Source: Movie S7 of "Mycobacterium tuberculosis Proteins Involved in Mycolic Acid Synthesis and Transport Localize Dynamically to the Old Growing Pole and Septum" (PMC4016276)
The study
The authors tag Mycobacterium tuberculosis enzymes of the fatty acid synthase-II (FAS-II) system, which makes mycolic acids for the cell envelope, and a mycolic acid transporter. They express them in Mycobacterium smegmatis mc2 155 and ask where they lie during growth and division.

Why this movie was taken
To follow one FAS-II enzyme, the reductase MabA, together with Wag31, an already established marker of the old cell pole. mCherry-Wag31 (red) is made constitutively from a single extra chromosomal copy; GFP-MabA (green) is made from a plasmid under an acetamide-inducible promoter (0.02% acetamide). Bacteria grow under an agar pad at 37°C; time 0 is after about 3 h of pre-incubation with inducer. Wide-field microscopy. Left panel: bright field (blue), GFP and mCherry merged. Right panel: GFP and mCherry only. One frame every 10 min, printed clock 00:00 to 14:50 h. Scale bar 5 µm.

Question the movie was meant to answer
Where and when does each of the two proteins appear in the cells as they grow and divide, and how do their positions compare over time?

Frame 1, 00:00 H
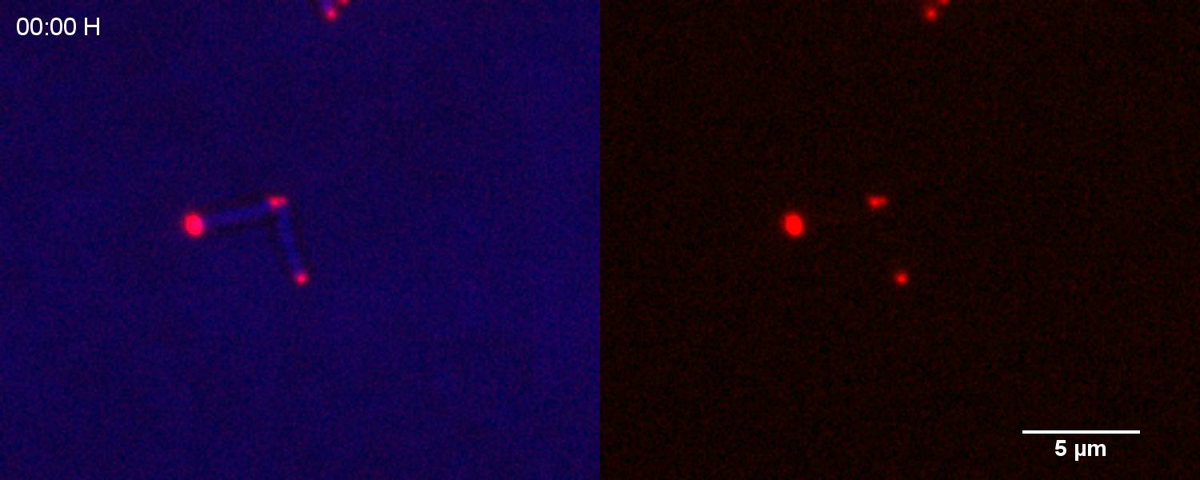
Mycobacteria grow by inserting new envelope at their poles rather than along their sides, with the old pole generally reported to extend faster. Wag31, the DivIVA homologue, gathers at the strongly curved membrane of the pole and helps organise peptidoglycan synthesis there. The outer envelope also needs mycolic acids, whose long meromycolate chain is built by FAS-II. MabA carries out one step of each elongation cycle, reducing the β-ketoacyl chain on its carrier protein. The experiment asks whether this enzyme is spread through the cytoplasm or concentrated where envelope is being built, at poles and septa, and whether it arrives with Wag31.

The film opens on two rods, each about 3.5 µm long, meeting in a V. They are probably sisters that have snapped apart after division but remain in contact. mCherry-Wag31 already marks both outer ends, which would be the old poles, but very unequally: one cell carries a far larger deposit, perhaps inherited through earlier divisions. A weaker double focus at the junction suggests that each new pole has its own Wag31. GFP-MabA is not detectable despite about 3 h with inducer, so its level is still too low to show any location.

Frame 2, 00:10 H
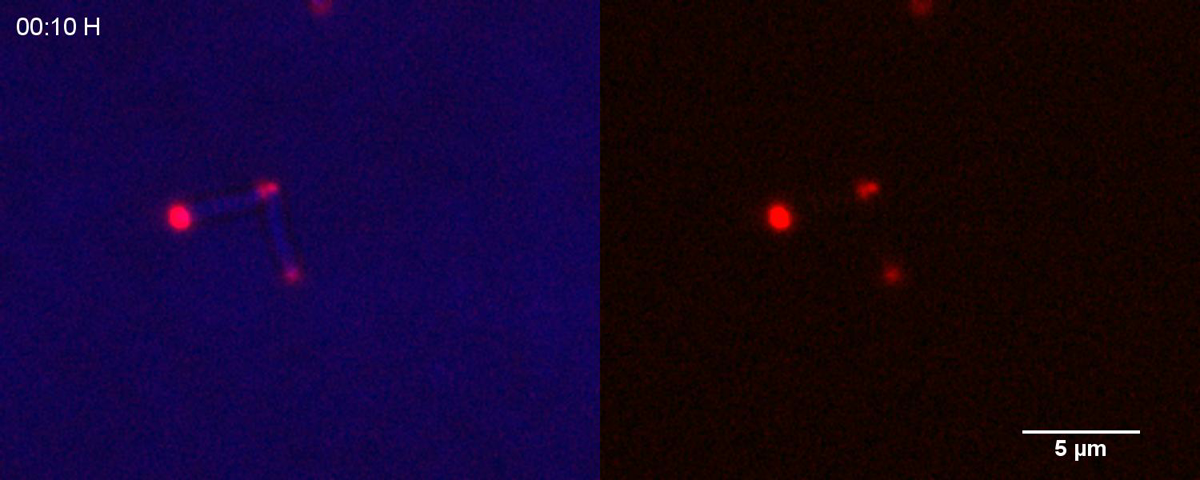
The cells keep their polar organisation and may be lengthening slightly. The spacing between each cell's two Wag31 deposits rises by roughly 0.2 to 0.4 µm, which would fit tip extension in a growing mycobacterium. Part of that could come from the shift in focus, so one interval is not enough to call it growth or to say which pole is extending.

Wag31 stays at the same four poles: the large deposit at one old pole, the small one at the other, and the touching pair where the sisters meet. That persistence over 10 min fits a scaffold held at the polar membrane rather than a protein that relocates quickly. The weaker old-pole deposit looks fainter and broader, but the neighbouring bacterium blurs too, so this is probably defocus rather than Wag31 loss. GFP-MabA remains undetectable, so its position still cannot be compared with Wag31.

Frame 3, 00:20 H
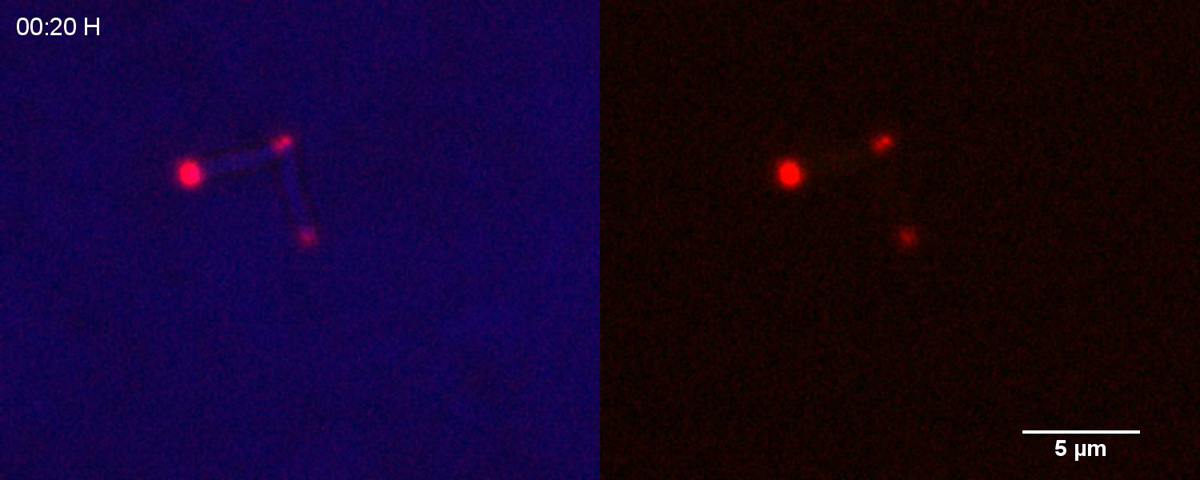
Both sisters appear to be growing: the spacing between Wag31 deposits rises by another 0.2 to 0.3 µm in each cell, to just over 4 µm. Two successive increases in both cells support elongation over the focus-shift explanation raised earlier. With the pole deposits as the only landmarks, the film still cannot tell whether the old pole, the new pole or both are adding envelope.

Wag31 stays at the tips as they move apart, as expected of a scaffold that remains at the curved polar membrane while new wall is laid down nearby. The large inequality between the two old poles also persists, and the paired deposits at the sisters' contact remain distinguishable.

A very faint haze now lies along the body of the cell with the large Wag31 deposit, without a clear polar focus. This could be the first GFP-MabA, dispersed in the cytoplasm, but it barely exceeds background and may be autofluorescence, so it needs to strengthen before its location means anything.

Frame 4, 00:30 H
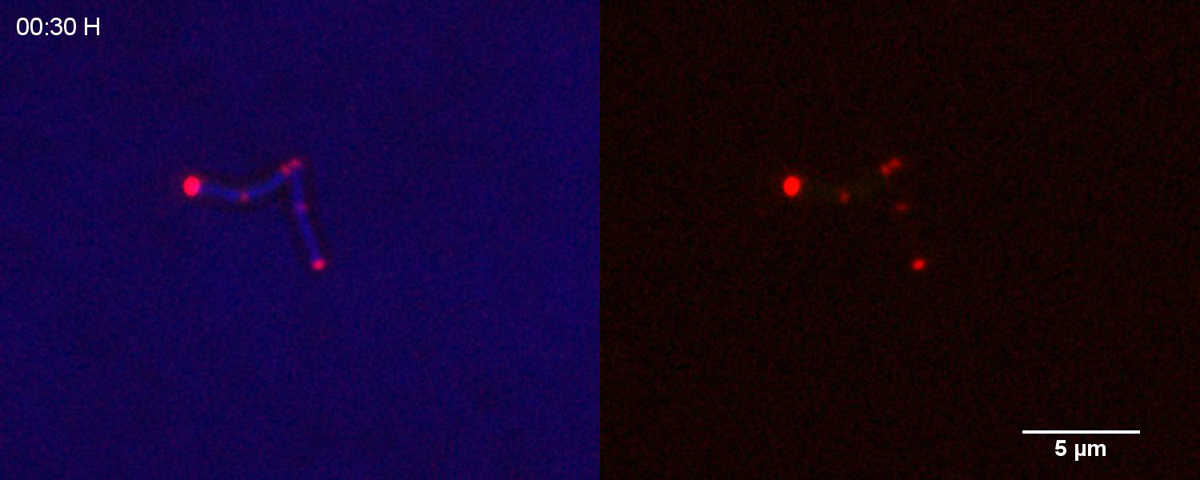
Both sisters have now gathered Wag31 inside the cell body as well as at the poles, suggesting that each is preparing to divide. A new weak focus lies almost exactly midway along the cell with the large deposit, and another lies somewhat nearer the new pole in its sister. In other work, Wag31 reaches the division site late, where it prepares the future new poles, so these are probably septa; no wall or constriction is resolved here. The sharper focus may have revealed foci that were already forming. It also restores a compact old-pole deposit in the second cell, supporting defocus rather than Wag31 loss.

Pole-to-pole length reaches about 4.4 µm in both cells, so elongation continues. The first cell now bends at its midcell focus, perhaps because its growing tips press against the sister and pad.

The faint haze persists in this cell, slightly clearer on both sides of the midcell Wag31. That favours low, dispersed GFP-MabA, but autofluorescence remains possible, and no MabA focus accompanies Wag31.

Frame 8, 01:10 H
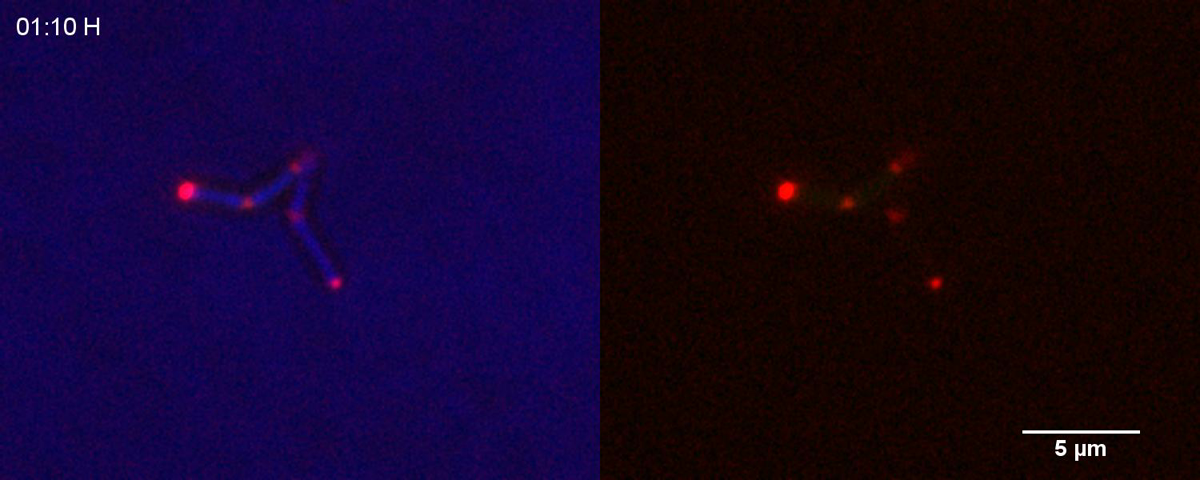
Both sisters keep elongating, and the internal Wag31 sites persist over 40 min, making them more convincing division sites than passing clusters. In the cell with the large deposit, the midcell focus becomes brighter and tighter, consistent with Wag31 building up at a maturing septum, though better focus contributes.

These foci also serve as landmarks. In that cell, both halves gain about 0.4 µm (total about 5.2 µm), so if the septum is fixed, both poles are extending at similar rates. The sister reaches nearly 6 µm and its old-pole half gains somewhat more, but its new pole is blurred, so that asymmetry is tentative. The sister now also bends at its Wag31 site, perhaps because growth against its neighbour bows the rod there.

The body haze strengthens in the first cell only, while the sister stays at background. Autofluorescence should be similar in sisters, so low, uneven expression of GFP-MabA from the plasmid is more likely. A faint MabA focus also forms at the first cell's midcell from about 00:50, about twice as bright as the haze. The sister's brighter old-pole Wag31 gives no such signal, so this is probably early recruitment of MabA to a site that Wag31 reached some 20 min before, not leakage of mCherry.

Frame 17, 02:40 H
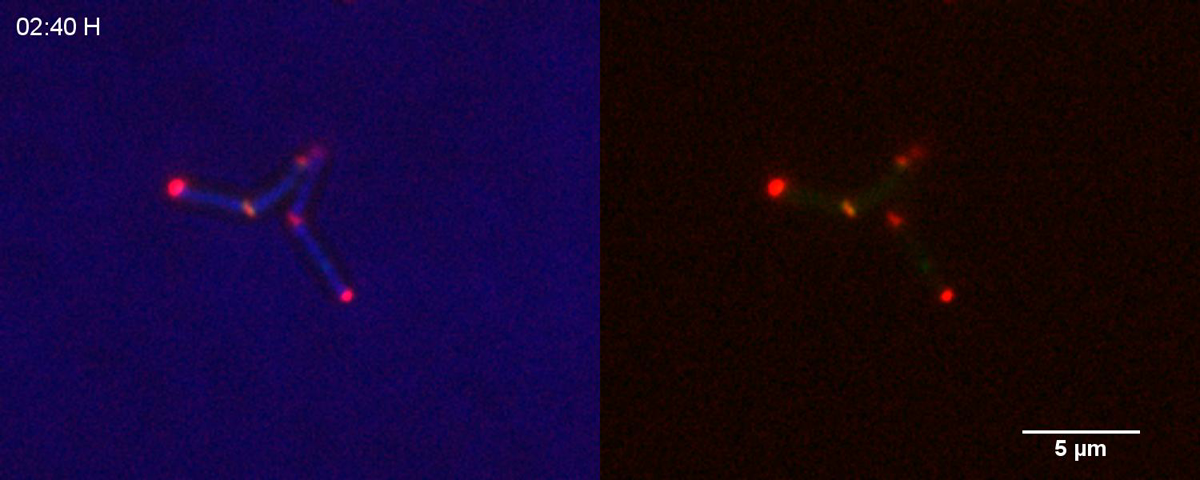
The first cell is now concentrating GFP-MabA at its septum, joining Wag31 that has been there since about 00:30. The faint MabA focus of 00:50 brightens steadily, about threefold by 02:40, and changes from a spot to a short bar across the cell, as expected of a septal plate seen edge-on. mCherry bleed-through is unlikely, since the far brighter old-pole Wag31 shows no GFP early in the film. MabA probably gathers here to supply mycolic acids for the two poles being built. It also forms a compact focus at the first cell's new pole by about 01:50 and a weaker one beside the large old-pole Wag31, while dispersed MabA persists along the body.

The sister, in which body GFP only becomes measurable from about 02:10, shows a weak cluster short of its old pole. Its division site strengthens in Wag31 with at most a trace of MabA, fitting uneven or delayed expression.

Each cell lengthens by about 1 µm, to roughly 6.2 and 6.9 µm, apparently more slowly than before. Both halves gain about 0.5 µm, so the sister's earlier hint of old-pole bias is not supported. Neither cell has visibly separated.

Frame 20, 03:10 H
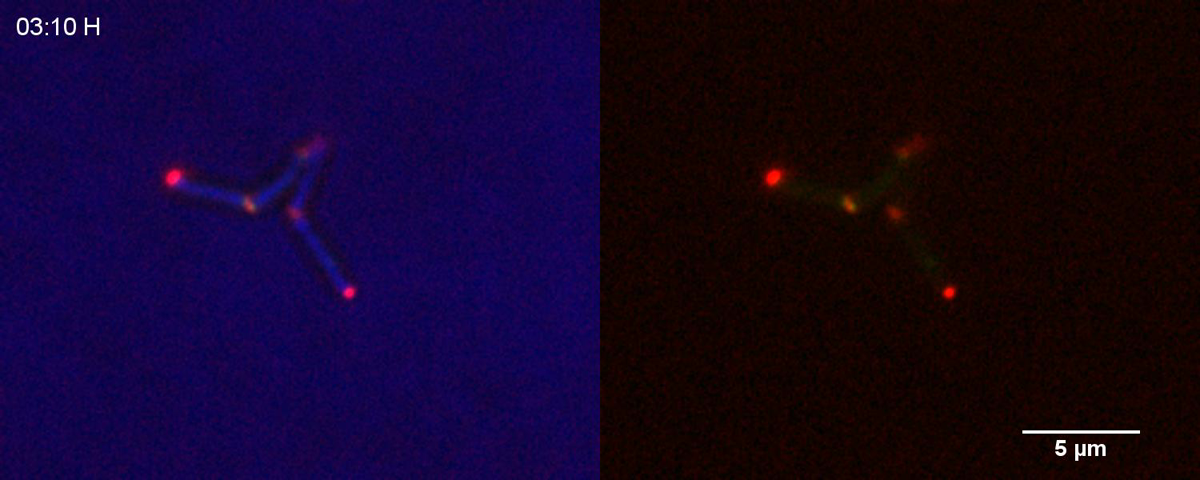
The first cell holds MabA and Wag31 together at its septum for another 30 min, so this is sustained recruitment rather than a passing overlap. The two signals do not coincide exactly: MabA extends slightly beyond the Wag31 core, and the offset varies. That would suit an enzyme gathered around the division site rather than bound one-to-one to the Wag31 scaffold, but the difference is near the resolution limit. The large old-pole Wag31 deposit carries only a weak MabA focus, well under half as bright as the septal one, so Wag31 abundance alone does not set where the enzyme collects. The sister's old pole shows a trace of MabA too.

In the sister, the weak MabA cluster short of the old pole brightens briefly, then dims and spreads. Nearby foci also lose sharpness, so defocus could account for this and the cluster need not have come apart. Its division site looks dimmer in Wag31, with perhaps a trace of MabA, though blur prevents a firm call.

Both cells keep elongating, by roughly 0.3–0.4 and 0.2–0.3 µm. The first cell's old-pole half may gain more, but its new pole is blurred. No separation is visible.

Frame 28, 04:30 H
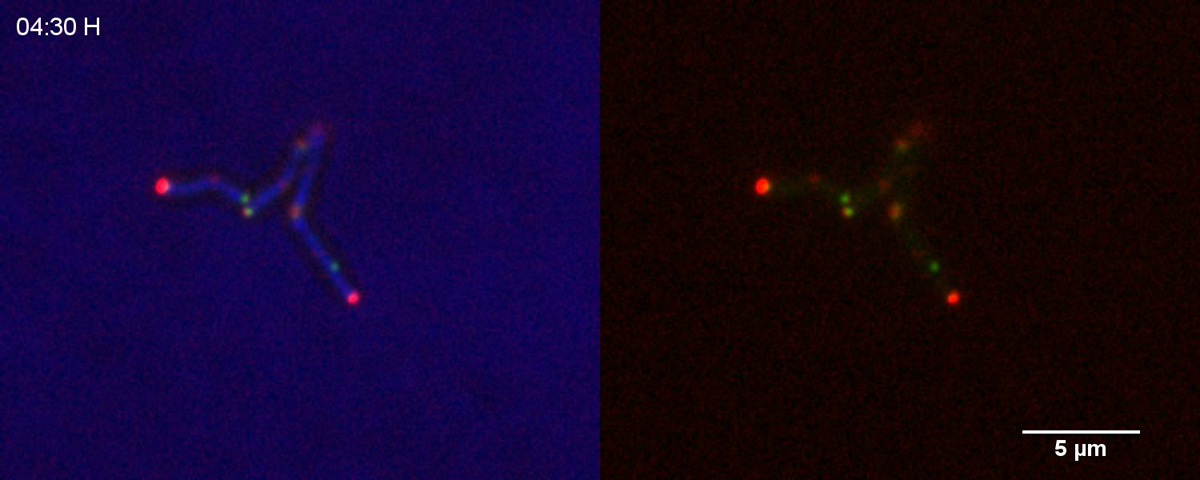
The first cell appears to be turning its septum into two new poles. The single MabA–Wag31 site becomes two foci, split since about 03:20 and now about 0.6 µm apart at the facing ends of the two halves. MabA increasingly dominates both foci, so it outlasts much of the Wag31 there and probably serves envelope assembly at the young poles. The sharper bend fits daughters parting, though a clear gap is not resolved.

Each half, now nearly 4 µm long, also gathers faint Wag31 internally, first in the old-pole half (about 04:00), then in the other (about 04:20). These are probably the next division sites. They lack clear MabA, so Wag31 again comes first.

MabA now stands out at both old poles as well. Beside the first cell's large Wag31 deposit it becomes about five times brighter than the body, helped by sharper focus, and at the sister's old pole it is about three to four times brighter, where the intense Wag31 partly masks it. The sister's division site also gains MabA, while its two sides each lengthen by about 0.5 µm. Its MabA focus near the old pole returns and persists without Wag31; it could be a Wag31-independent assembly or an expression aggregate.

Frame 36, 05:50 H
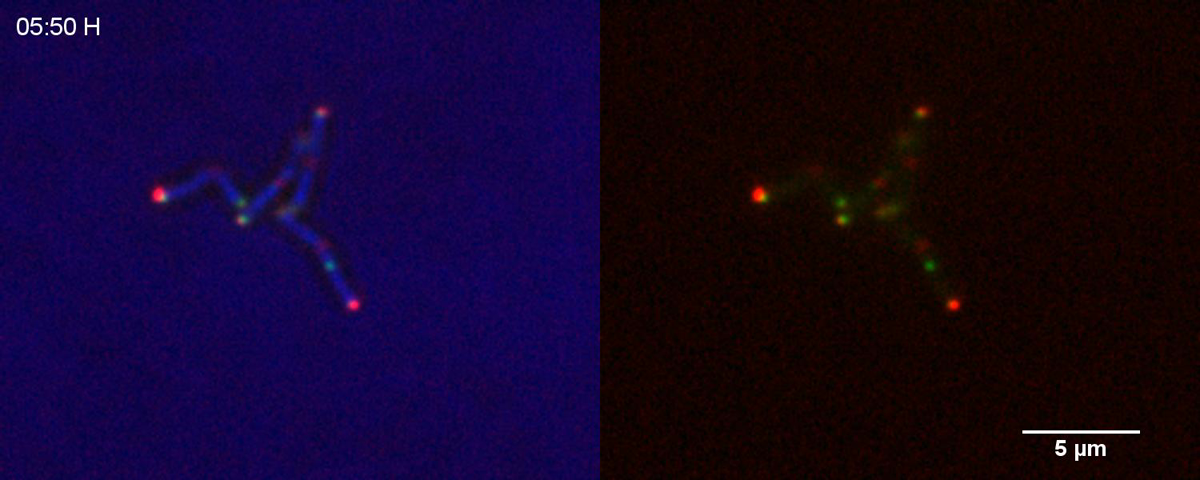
The sister now appears to be dividing its septum into two young poles, about two hours after the first cell. Its compact MabA–Wag31 site broadens from about 05:20 into an elongated, increasingly MabA-rich signal bridging two slightly offset, sharply angled halves. Two foci are not cleanly resolved, nor is full separation.

MabA keeps building up at established poles. It strengthens on the inner flank of the first cell's large Wag31 deposit and mixes with Wag31 at the sister's advancing new pole. It remains at the sister's old pole too, at roughly two fifths of the first cell's old-pole level and largely hidden under saturated Wag31. Since saturated Wag31 showed no GFP at the start, these signals are MabA rather than bleed-through. MabA may therefore build up at old poles as expression rises, to supply mycolic acid synthesis beside Wag31.

All four halves lengthen by about 0.5 µm. Both sister halves now show internal Wag31, probably their next division sites, without clear MabA. The sister's separate MabA focus persists, while the old pole moves about 0.4 µm away from it, suggesting tip extension if the focus is fixed.

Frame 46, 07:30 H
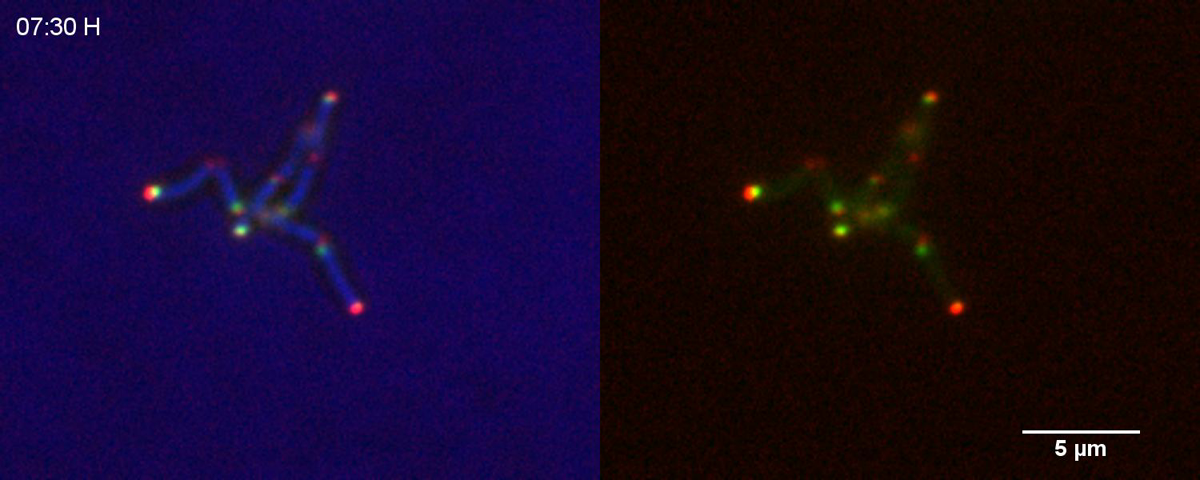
MabA strengthens at all established and young poles. The inner flank of the first cell's large Wag31 deposit gains MabA steadily, the sister's new pole shows the same inner-MabA, outer-Wag31 layering, and the first cell's two young poles brighten. The sister's old pole gains MabA as well, though less, so it lags rather than lacks the enzyme. Sharper focus helps at the end, but the first cell's old-pole gain came earlier. MabA probably gathers just behind Wag31, near the zone of envelope synthesis.

The first cell's young poles now lie about 1 µm apart, supporting division. The sister's septal signal lengthens, consistent with its own poles parting, though it remains poorly resolved.

The sister's isolated MabA focus holds about 0.9 µm from the internal Wag31 site until about 06:40, then shifts to within 0.4 µm by 07:10 and stays there. It is therefore mobile and was not a valid landmark for tip extension. Capture at a maturing division site is plausible; a drifting aggregate remains possible. The first cell's new-pole half also shows a small MabA focus at its internal Wag31, hours after Wag31 gathered there.

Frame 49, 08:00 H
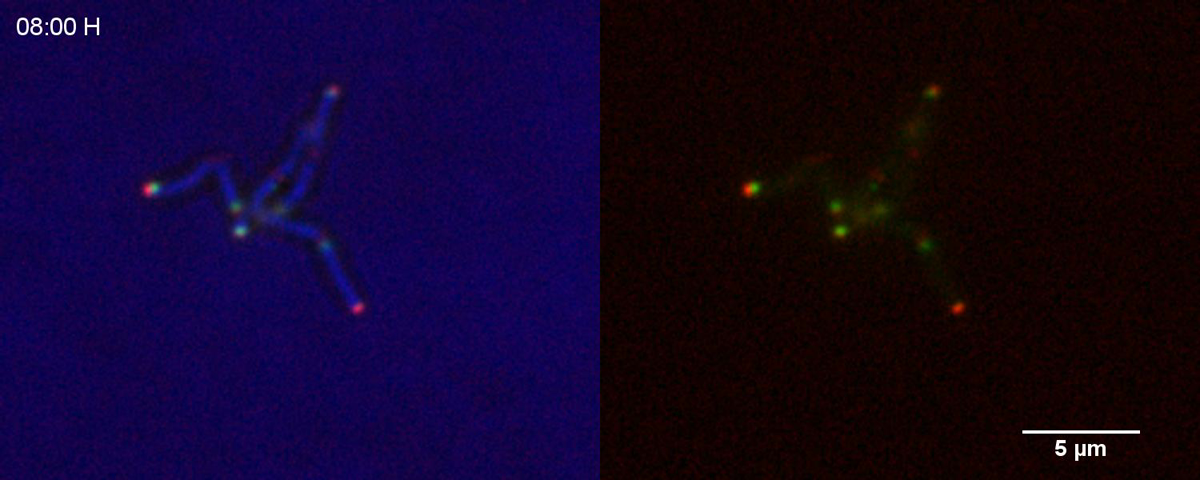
The four halves mainly hold their polar organisation while growing slowly: the sister's new pole advances about 0.2 µm, and the other tips barely move. Both proteins dim together everywhere, pointing to focus or illumination rather than MabA or Wag31 loss.

Layering persists through the dimming: at the first cell's old pole and the sister's new pole, MabA stays about 0.2–0.3 µm behind the Wag31 cap. With less glare the two are easier to separate, supporting a MabA zone just behind the tip scaffold. The sister's old pole is still dominated by Wag31 but carries MabA too, several times brighter than the cell body, with only about 0.1 µm between the two. The first cell's young poles remain about 1 µm apart and MabA-rich.

In the first cell's new-pole half, a weak MabA focus becomes distinct from about 07:50, roughly 0.4 µm from the internal Wag31, toward the young pole. It may be early MabA gathering beside a future division site, though it is near background. The sister's mobile MabA focus remains beside its internal Wag31, favouring retention there over passing drift, but an aggregate is not excluded.

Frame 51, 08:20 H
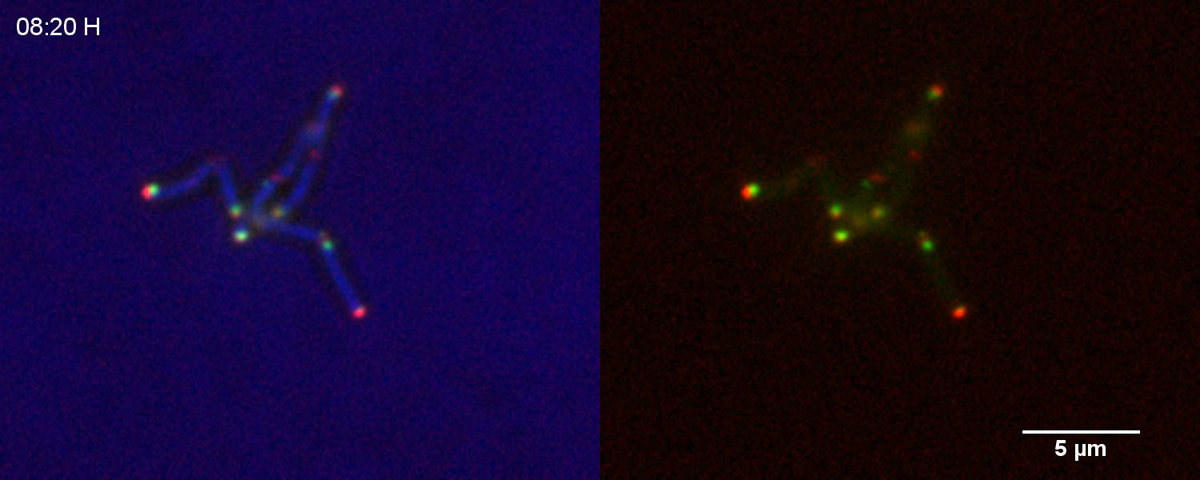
The sister's division site now looks more like two young poles. Its elongated MabA–Wag31 signal has tightened on the new-pole side into a compact focus, with a more diffuse patch about 0.8–0.9 µm away at the facing end of the other half. That is the arrangement the first cell reached earlier, though focus also sharpens here and no gap between daughters is resolved. MabA probably stays at these ends to support mycolic acid synthesis.

Most foci brighten together, confirming that the earlier dimming was not loss of protein. The first cell's young poles remain MabA-rich and about 1.1 µm apart, and MabA still lies just inside Wag31 at its old pole and at the sister's new pole. The sister's old pole keeps its weaker MabA under strong Wag31.

The weak MabA focus in the first cell's new-pole half persists about 0.45 µm from internal Wag31, so it is unlikely to be noise. The sister's mobile focus stays beside its internal Wag31, and a second, weaker MabA spot now appears on the other side of that Wag31, about 0.5 µm from the first. MabA flanking Wag31 on both sides suits a maturing division site better than a single aggregate. The sister's outer tips separate by only about 0.2 µm.

